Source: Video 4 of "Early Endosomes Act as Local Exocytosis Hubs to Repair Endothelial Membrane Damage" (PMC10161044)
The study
The authors wound the plasma membrane of single cultured primary human umbilical vein endothelial cells (HUVEC) with a two-photon laser (820 nm), film the response by live confocal microscopy at 37 °C, and ask which internal membranes, if any, take part in repair.

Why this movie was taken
It follows two early endosome reporters together in a wounded cell. Cells co-express GFP-2xFYVE (green), which marks early endosomes, and TfR-pHuji (red), the transferrin receptor, an early endosome membrane protein, fused to a pH-sensitive red fluorescent protein used to report fusion with the cell surface. No drug treatment is mentioned; the buffer presumably contains calcium. Single merged panel. The white circle and red triangle mark the laser wound site; white arrows are the authors' annotations. Labels read "Before wounding" and "After wounding". Frames are about 1.49 s apart; the printed clock runs from -00:02 to 01:00 (apparently min:s), with wounding at about 0. Scale bar 10 µm.

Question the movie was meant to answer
Do the green and red signals change after membrane wounding, and if so how, when, and where in the cell relative to the wound and to each other?

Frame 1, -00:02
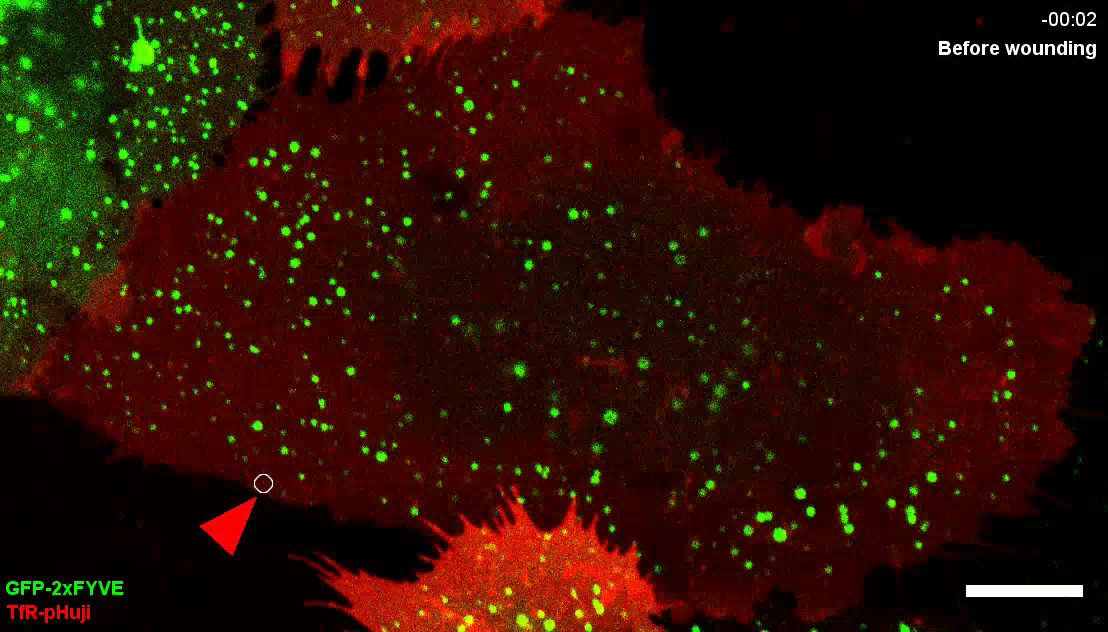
The target is a single, thinly spread endothelial cell whose early endosomes can be followed together with the transferrin receptor they recycle. GFP-2xFYVE binds PI3P, a lipid made on the cytosolic face of early endosomes, so each punctum is one endosome or a small cluster. The transferrin receptor normally cycles between these endosomes and the plasma membrane. Its pHuji tag is expected to face the endosome lumen or the outside medium, so acid dims it inside endosomes and neutral pH brightens it at the surface.

Before wounding, the plasma membrane appears intact, with a continuous margin at the target site. Discrete FYVE-positive endosomes are scattered through the cell, including several within a few micrometres of that site. Most lack obvious pHuji signal, as expected if their lumens are acidic, while the diffuse pHuji is probably mainly surface receptor, stronger along parts of the margin. The neighbour below expresses far more reporter, so its overlapping signals are harder to interpret.

The laser will tear the membrane at this edge, presumably letting calcium in. Endosomes fusing with the surface should expose pHuji to neutral medium and brighten it, perhaps as they lose FYVE. Brightening alone could also mean that an endosome lost its acidity without fusing.

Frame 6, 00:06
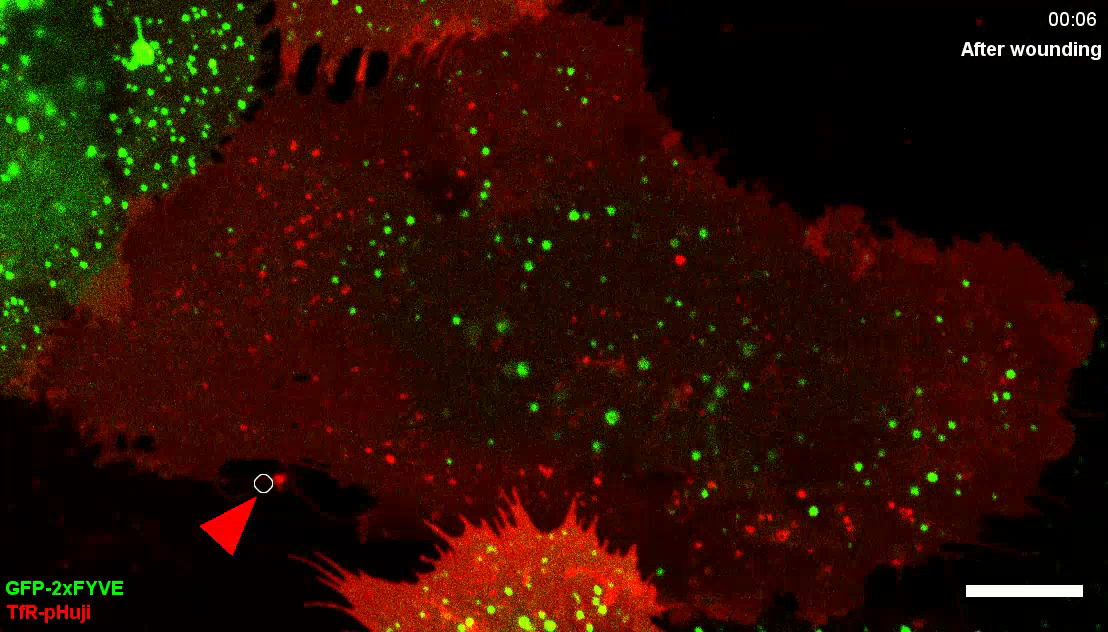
The wounded cell has converted much of its early endosome population within seconds, in a wave running away from the tear. By 00:01 the margin has opened into gaps and endosomes up to about 40 µm away have lost FYVE; the front reaches about 55 µm by 00:03 and 65 µm by 00:04, roughly 10 µm per second. From about 15 µm outward, TfR-pHuji puncta appear at the matching positions. In the nearest 10 µm almost every endosome loses FYVE but few leave a pHuji spot, perhaps because receptor disperses faster there than the frames can catch, or because FYVE left without any pH change. A few distant endosomes brighten in pHuji while still FYVE-positive, and diffuse GFP briefly rises around converting groups, so FYVE is shed into the cytosol.

This fits calcium entering at the wound and driving endosomes to fuse with the plasma membrane, though calcium is not imaged and loss of acidity plus FYVE release remains possible. The response is graded: about 95% of endosomes within 10 µm lose FYVE, but only about 30% beyond 50 µm, and many central ones are spared, probably because they lie deeper. Neighbouring cells keep their puncta, arguing against bleaching. A compact pHuji-bright body also appears beside the laser site, perhaps crumpled membrane or laser damage.

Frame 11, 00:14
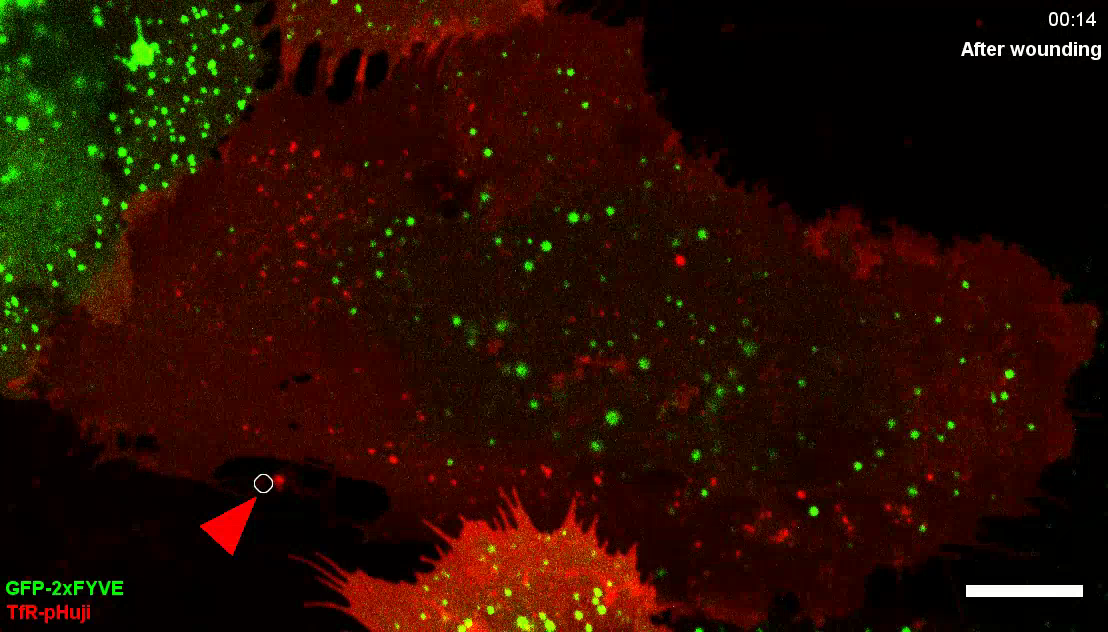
The endosome conversion stops almost at once, so the wound triggered a brief, self-limiting burst. The last clear case comes at 00:07, about 57 µm from the tear toward the far end of the cell: one bright FYVE-positive endosome loses its signal within a frame and leaves a TfR-pHuji spot in its place. Others nearby had converted a few seconds earlier, yet several still keep FYVE, as do the central endosomes, so the signal either faded before reaching threshold there or those endosomes were not positioned to respond.

Most converted spots stay where they formed and none stream toward the tear, but they are already fading, and faster near the wound: spots 15–20 µm away lose about half their contrast by 00:09, those 40–50 µm away about a third by 00:14. Neighbouring cells' pHuji dims far less, so bleaching is not the main cause. If the endosomes have fused, receptor spreads fastest beside the wound; re-acidification would also fit. FYVE rarely returns, so PI3P identity is not quickly restored.

At the wound, the thin margin keeps retracting: the gaps widen from about 30 to 39 µm² and round up, and small openings in the nearby lamella enlarge. Calcium-driven actomyosin contraction is a likely cause. This shows edge mechanics, not whether the membrane has resealed.

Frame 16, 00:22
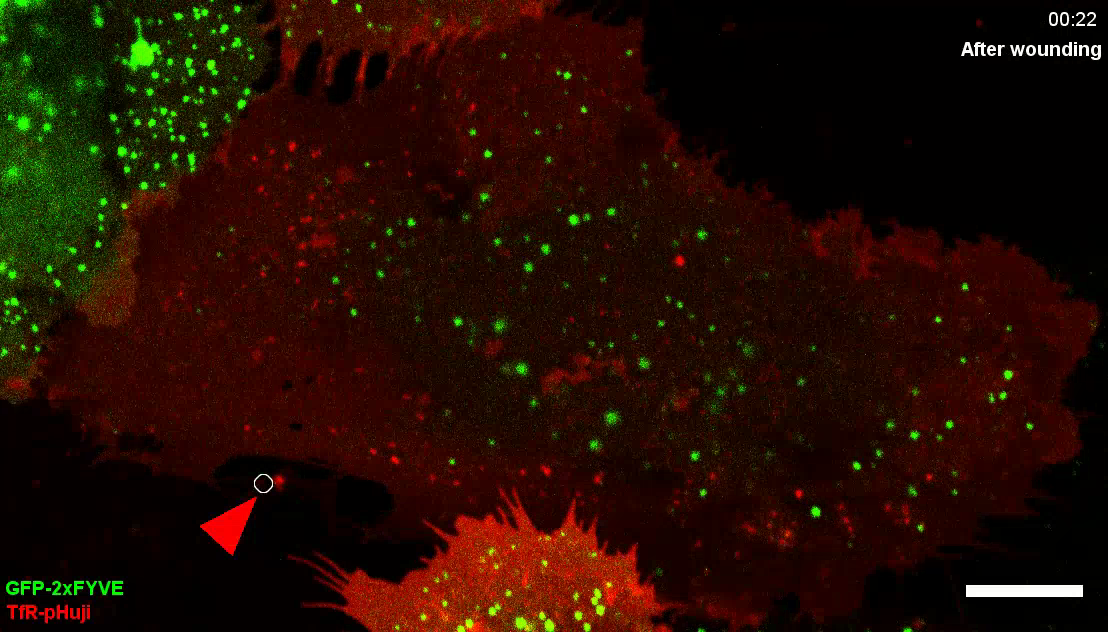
The wounded cell has settled into a plateau: the endosome burst is over, and no clear new FYVE-to-pHuji conversion appears. Central and far-end endosomes keep FYVE, so whatever triggered the burst no longer recruits them, probably because calcium has fallen or the fusion-ready pool near the surface is spent.

Converted TfR-pHuji spots across the cell stay in place but lose about a third of their contrast without regaining FYVE, while pHuji in the unwounded neighbour dims by only about a tenth. Bleaching therefore explains little of it; receptor spreading into the plasma membrane would do this, but so would re-acidification, re-internalisation or slight focus drift. The broader pHuji patches in the cell centre extend and reshape, perhaps as surface folds or recycling membrane; they do not replace FYVE puncta.

Near the wound, the deeper pair of small lamellar openings shrinks, suggesting local re-spreading, but the one closest to the tear still widens, and the large marginal gaps grow slightly to about 44 µm². Contraction and re-spreading thus overlap. Endosomes still do not gather at the tear, and membrane sealing itself cannot be read here.

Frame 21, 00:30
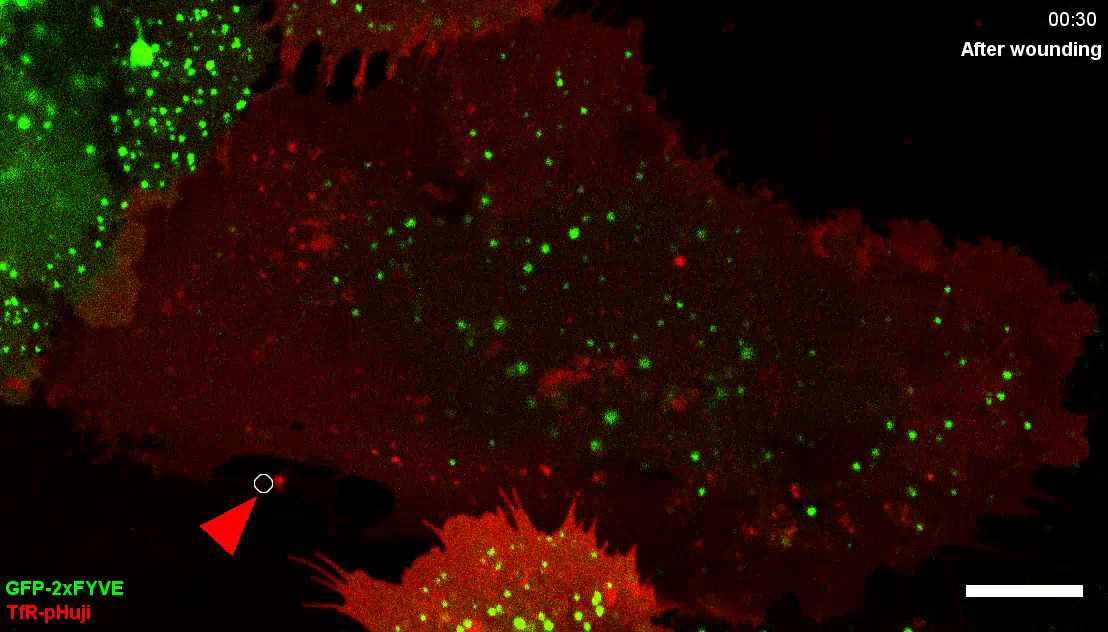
The wounded cell stays in its plateau, with no clear new FYVE-to-pHuji conversion over these eight seconds. The remaining FYVE-positive endosomes in the centre and far end mostly persist and still make short moves, so they look like working endosomes left out of the burst. A few central ones weaken without gaining a pHuji spot, which probably reflects drift out of the focal plane rather than fusion.

Most converted TfR-pHuji spots keep fading in place, faster than pHuji in neighbouring cells, while a few bright ones, including one in the upper central region and the body beside the tear, barely change. This uneven loss fits receptor escaping at different rates from fused endosomes, but does not exclude re-acidification or re-internalisation.

Near the wound, the cell closes the deeper pair of small lamellar openings and keeps a third, which supports local re-spreading. The large marginal gaps hold their area, so retraction has stopped there without the edge recovering. No endosomes have moved in to line the tear. The neighbour below now pushes a smooth lamella about 1 µm between its filopodia into the free space beside the torn margin; whether the wound prompted this is unknown.

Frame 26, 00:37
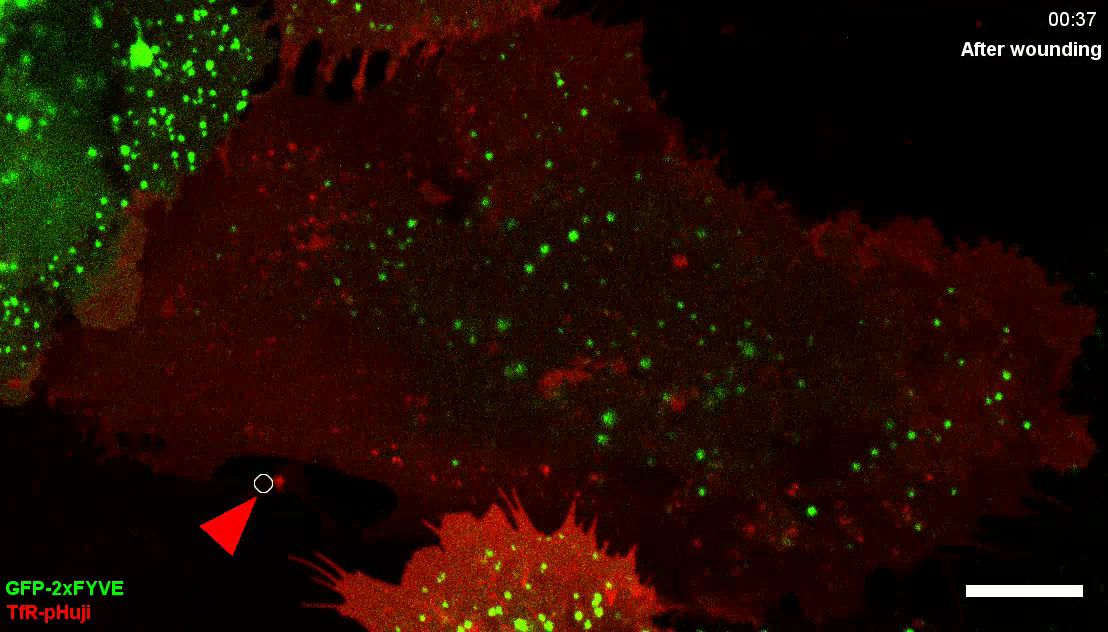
The wounded cell remains past its endosome burst, and what changes now is mainly the look of the converted membrane and the torn edge. A bright, compact TfR-pHuji spot in the upper central region, steady since it converted, dims and broadens between 00:31 and 00:37 without gaining FYVE. Its total signal hardly changes, so the structure has probably flattened or moved slightly out of focus rather than lost receptor. Other converted spots go on fading in place, while the elongated central patch persists.

Most FYVE-positive endosomes in the centre and far end persist and jostle locally, with no clear new conversion. The depleted periphery still holds only a handful of FYVE puncta, most of them spared from the start; one on its inner border has been growing steadily brighter, either rising into focus or regaining PI3P. That is too little to call recovery.

At the wound, the last small interior opening closes by about 00:36. Between 00:31 and 00:33 the thin strand between the two large gaps shifts toward the tear, so the outer gap widens and the one at the tear narrows while their combined area stays the same. The cell re-spreads inside while its margin only rearranges. The neighbour below keeps advancing its lamella, and no endosomes gather at the tear.

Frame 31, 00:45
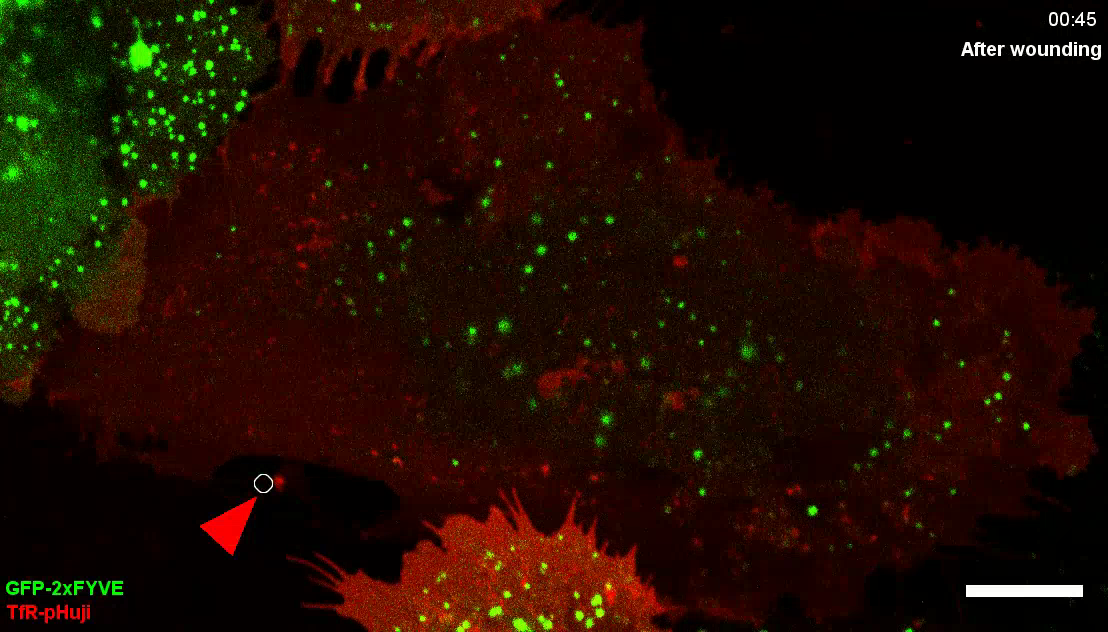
The wounded cell stays in its plateau, and its remaining early endosomes behave like ordinary moving organelles rather than fusion candidates. In the centre, one of a pair of FYVE-positive endosomes shifts a micrometre or so toward its partner and sharpens. Just below them another appears abruptly at 00:42 and weakens by 00:45 without gaining TfR-pHuji. It most likely passed through the focal plane, which cautions against reading any single FYVE loss, including a few dimming at the far end, as exocytosis.

The few FYVE puncta in the depleted periphery persist where they were, so they are real endosomes, most of them spared by the burst rather than newly arrived. The region around them is not repopulated, so the early endosome pool lost in the burst has not been replaced after 45 s.

Small TfR-pHuji spots inward of the wound fade further, while some along the nearby margin remain visible. The marginal gaps hold their outline, and no endosomes gather there. Both adjoining cells are active: the one below extends its lamella almost another micrometre beside the torn margin, and the one on the wounded cell's other flank slowly broadens a rounded lobe over or along it.

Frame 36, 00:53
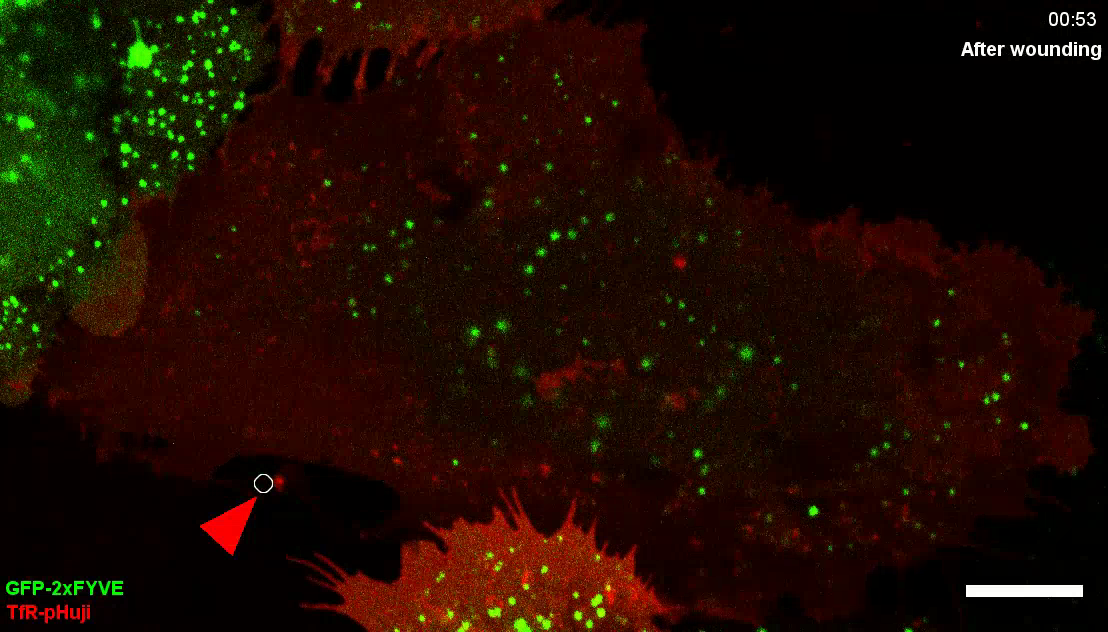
The wounded cell stays in its plateau, with its surviving early endosomes trafficking locally and no clear new conversion. Just above the centre, another FYVE-positive endosome appears at about 00:50 beside an existing one and persists, having either moved along the row or risen into focus. Lower down, two touching endosomes separate slightly and dim, while a nearby pair stays bright; without a TfR-pHuji flash or lasting spot, motion and changing focus explain this better than fusion. These endosomes therefore remain mobile and keep their PI3P, although the burst passed them by.

The wound-side TfR-pHuji cluster has faded further toward the diffuse background, consistent with slow receptor dispersal but not proof of it. The bright upper-central spot instead becomes compact and brighter again from about 00:52, still without FYVE, which favours a change of focus or shape over receptor loss. Larger central patches and some spots near the margin persist. The handful of peripheral FYVE puncta remains, but the depleted region is still largely empty, so replacement takes longer than this movie has run so far. The marginal gaps keep their shape, no endosomes gather at the wound, and the neighbour's lamella stops advancing.

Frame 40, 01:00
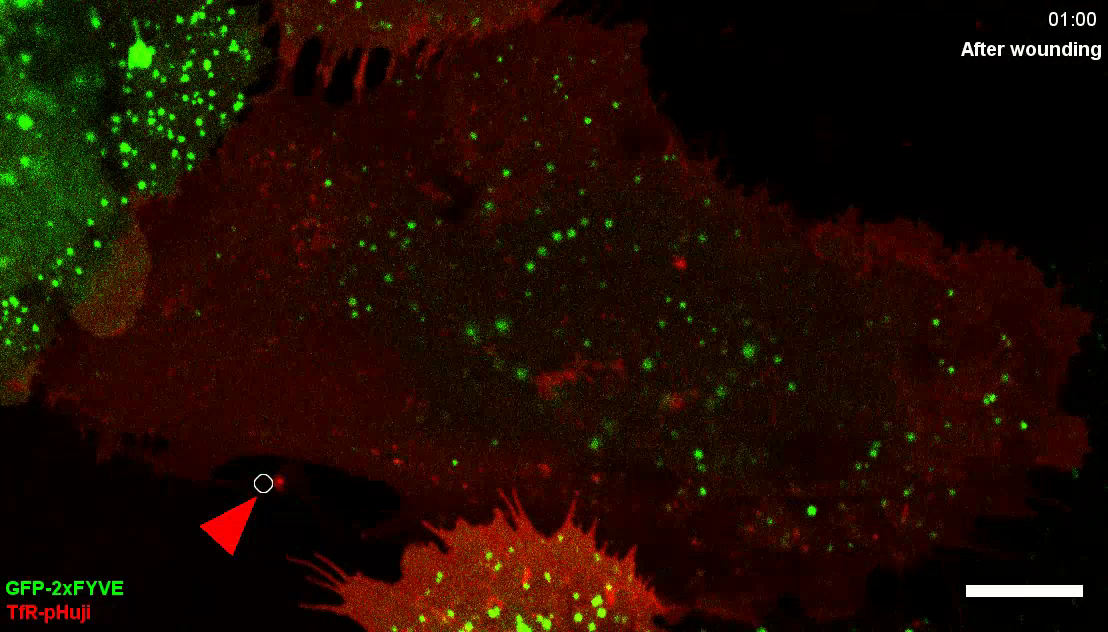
The wounded cell ends the movie in its plateau: its surviving early endosomes still traffic locally, and no clear new conversion occurs. In the centre, one FYVE-positive endosome weakens and another sharpens a little below it; toward the far end, faint puncta become clearer. None of the losses leaves a new TfR-pHuji spot, so movement and focus explain them best. Neighbouring cells keep their dense FYVE puncta.

The wound-side TfR-pHuji cluster is faint but still resolvable, so receptor dispersal, if that is the cause, is incomplete at one minute. The depleted periphery holds only about half a dozen FYVE puncta, fewer than a tenth of its original number, so the lost endosome pool has not been replaced.

Overall, wounding triggered a seconds-long, cell-spanning but graded response, strongest near the tear and consistent with early endosome exocytosis. The marginal gaps persist and no surviving endosomes have gathered there. Any contribution to repair would therefore come from membrane added where the endosomes already lay, both beside the tear and far from it, rather than from endosomes travelling to patch it; resealing itself was not measured.

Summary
In the resting endothelial cell (-00:02), FYVE-positive early endosomes carry PI3P and show little TfR-pHuji, as expected if acid dims the receptor tag. By 00:01 the wounded margin had opened and endosomes up to about 40 µm away had lost FYVE; the front reached about 55 µm by 00:03 and 65 µm by 00:04, and the last clear conversion came at 00:07. TfR-pHuji spots replaced many lost puncta from about 15 µm outward, a few passing through a double-positive state, but rarely within 10 µm of the tear. Diffuse GFP rose briefly around converting groups, as expected if FYVE was shed into the cytosol. Calcium entry driving endosomes to fuse with the plasma membrane would explain this, although calcium was not imaged.

The cell then entered a plateau. Many central and far-end endosomes kept FYVE and moved locally, most pHuji spots faded well beyond the dimming seen in neighbours, and the depleted periphery was barely refilled by 01:00. Small interior openings widened, then closed by 00:36, while the large marginal gaps reached about 44 µm² by 00:22 and persisted. Surviving endosomes never gathered at the tear. Resealing was not measured.

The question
For this one cell, the movie clearly answers whether, when and where the signals change, and partly answers why. FYVE puncta disappear and many TfR-pHuji puncta appear at matching positions, nearly all by 00:04. The change spreads outward and is graded: about 95% of endosomes within 10 µm of the wound lose FYVE, but only about 30% beyond 50 µm, and many central ones are spared. Frames from -00:02 to 00:06 show the timing, the 00:03–00:04 frames the order of change, and -00:02 against 00:14 the outcome. Neighbouring cells largely keep FYVE. Early endosome exocytosis fits best; in this cell alone, neutralisation without fusion, plus FYVE release, is not excluded. Companion movies help: transferrin-AF488 cargo, which neutralisation should not dim, also disappears near a wound within seconds (Video 3), and FYVE puncta largely persist after histamine (Video 5), so not every calcium rise is enough. Later single-punctum losses are ambiguous because endosomes move and change focus.

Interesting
First, endosome fate is local. In the cluster about 45 µm away, one endosome converts while another roughly 2 µm from it keeps FYVE to 01:00. Depth or fusion machinery may matter as well as calcium. I am fairly sure of the pattern, not the cause; TIRF with calcium imaging and SNARE or calcium-sensor knockdown could test it.

Second, pHuji spots differ in lifetime. Spots 15–20 µm from the tear lose half their contrast by 00:09 and those 40–50 µm away by about 00:22, whereas the bright upper-central spot lasts; it broadened by 00:37 with little change in total signal and was compact again by 01:00, favouring focus or shape change. Lasting spots could be clustered receptor, a flickering pore as described in neurons (PMC4217495) or an unfused neutral endosome. Later endocytosis at former fusion sites is reported in wounded HUVEC (PMC11672324), so re-internalisation may contribute to late fading. Confidence in the pattern is high; brief external acid pulses should dim only compartments open to the medium.

Third, both adjoining cells move. The neighbour below extends a lamella about 3 µm beside the torn margin between about 00:17 and 00:50, and the upper-left neighbour's lobe pulls back slightly at 00:01, then grows from about 40 to 59 µm² over or along the wounded cell. They could be responding to lost tension or a released signal, or protruding spontaneously. Confidence in the movement is high, in a link to the wound low; unwounded controls and purinergic blockers would help.

